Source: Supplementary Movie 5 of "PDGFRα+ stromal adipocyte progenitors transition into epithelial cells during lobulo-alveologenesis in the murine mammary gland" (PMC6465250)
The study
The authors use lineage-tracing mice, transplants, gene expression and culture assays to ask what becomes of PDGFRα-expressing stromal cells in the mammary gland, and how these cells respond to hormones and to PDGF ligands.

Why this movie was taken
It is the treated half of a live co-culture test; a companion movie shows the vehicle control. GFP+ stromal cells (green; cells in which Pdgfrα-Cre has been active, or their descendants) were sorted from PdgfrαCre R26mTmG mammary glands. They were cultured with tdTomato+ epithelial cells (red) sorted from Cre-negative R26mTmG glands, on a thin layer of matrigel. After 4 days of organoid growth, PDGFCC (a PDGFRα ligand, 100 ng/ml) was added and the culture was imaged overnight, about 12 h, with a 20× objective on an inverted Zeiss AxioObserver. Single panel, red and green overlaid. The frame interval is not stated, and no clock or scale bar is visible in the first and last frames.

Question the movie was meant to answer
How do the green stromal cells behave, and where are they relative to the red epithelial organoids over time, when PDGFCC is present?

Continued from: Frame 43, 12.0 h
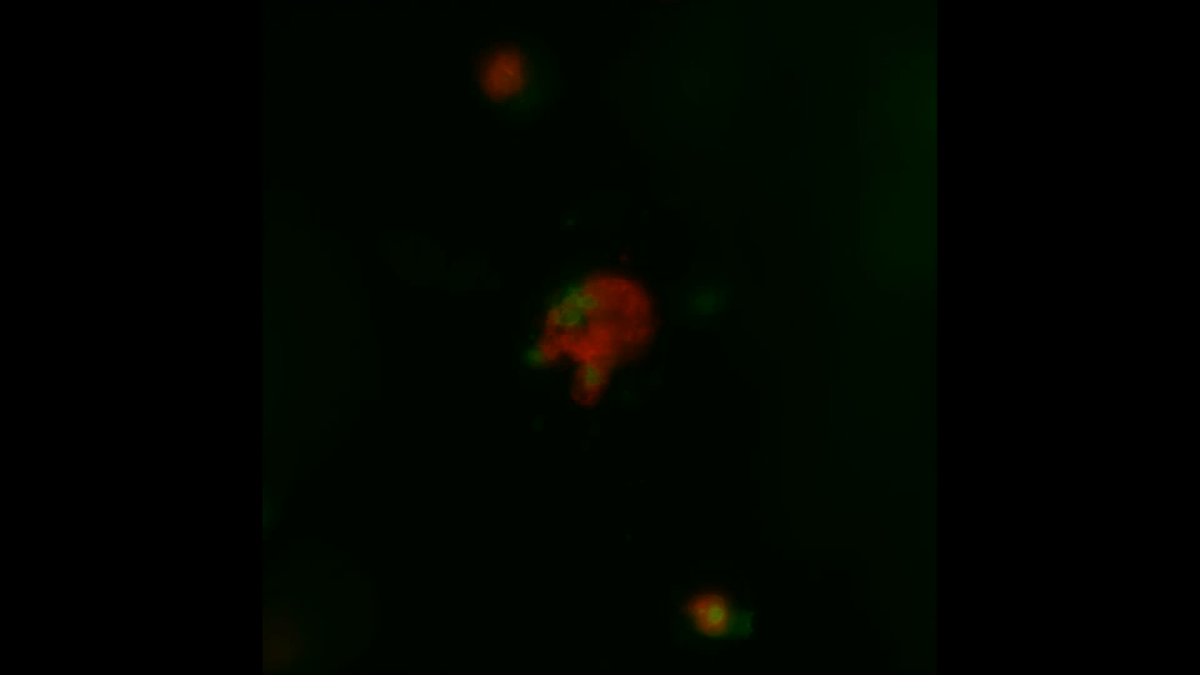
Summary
Mammary epithelium and PDGFRα-lineage stromal cells interact through adhesion, matrix and paracrine ligands; PDGF-CC activates PDGFRα (PMC6063412) and so can drive actin remodelling. GFP reports lineage history, not current receptor or fate. At 0 h, stromal cells already touch a lobed epithelial organoid, one with a forked process in the gel and one across the neck of the lower lobe. By 2.0 h the process has shortened to a stub at the cleft, while the right-lobe cell reaches outward. The cleft cell rounds up by 3.7 h, spreads along the epithelium at 4.9–5.7 h and gathers back by 7.1–7.4 h. A second GFP+ body on the left lobe meets it from 10.3 h. The right-lobe cell extends on a tether, appears to lose it by 9.1 h, rounds, then elongates again from 10.3 h. The organoid stays lobed, with a lower projection and a left lobe that ends pointed. By 12 h, GFP signal lies in the cleft and left-lobe region, on the lower projection and at the left tip. The stromal cells thus cycle asynchronously between protrusion and contraction, probably through Rac and myosin, mostly holding epithelial contact.

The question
Partly answered. With PDGF-CC present, the stromal cells are motile, and most visible GFP stays at or over the epithelium. On the main organoid, GFP shifts from mostly along the rim at 0 h to mostly within the outline from about 8.6 h. The clearest change is at the cleft: a process projecting into the gel gives way to a compact group of ring-like cells inside the outline at 12.0 h. From 8.6 h tdTomato is about a quarter weaker where GFP lies on the left lobe and the lower lobe, which favours insertion between epithelial cells over simple overlap. The right-lobe cell goes the other way, separating by 9.1 h. In the vehicle movie, GFP remains mainly as flattened caps on the rim of a round organoid, although GFP+ cells bridging two other epithelial bodies shorten as these come together early on. Motility and contraction therefore do not need added ligand; a shift inward may, but one differently shaped organoid per condition, in widefield, cannot establish it.

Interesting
First, GFP lies within the lower lobe's outline from 0 to 12 h, and its ring at about 10–11 h matches a hole in the tdTomato. It could be a stromal cell between epithelial cells, or one filling a pre-existing gap or fold. In other mammary co-cultures fibroblasts loop around branch necks and their contractility is needed for branching (PMC10805323), so it may instead be cinching the neck. Persistence is fairly certain, integration likely but unproven. The small cluster also keeps GFP within its outline from 0 h, without a tdTomato hole. Confocal z-stacks with E-cadherin, keratin and laminin staining would separate these.

Second, GFP-bearing cells accompany both narrow epithelial projections, the lower lobe and the left tip, where a long-present GFP glow brightens as the tip narrows by 12.0 h. Stromal cells may pull on or signal to the epithelium there. The association is moderately sure, causation weak. Laser ablation of the cap cell, myosin inhibition or traction imaging could test it.

Third, the stromal cell beside the lower lobe shrinks steadily, to about a quarter of its starting area by 9.1 h, and cannot be distinguished from a faint glow from 11.4 h. It may have died, moved out of focus or joined the epithelium; I cannot choose. Three-dimensional tracking with a death dye, in treated and control cultures, would decide.

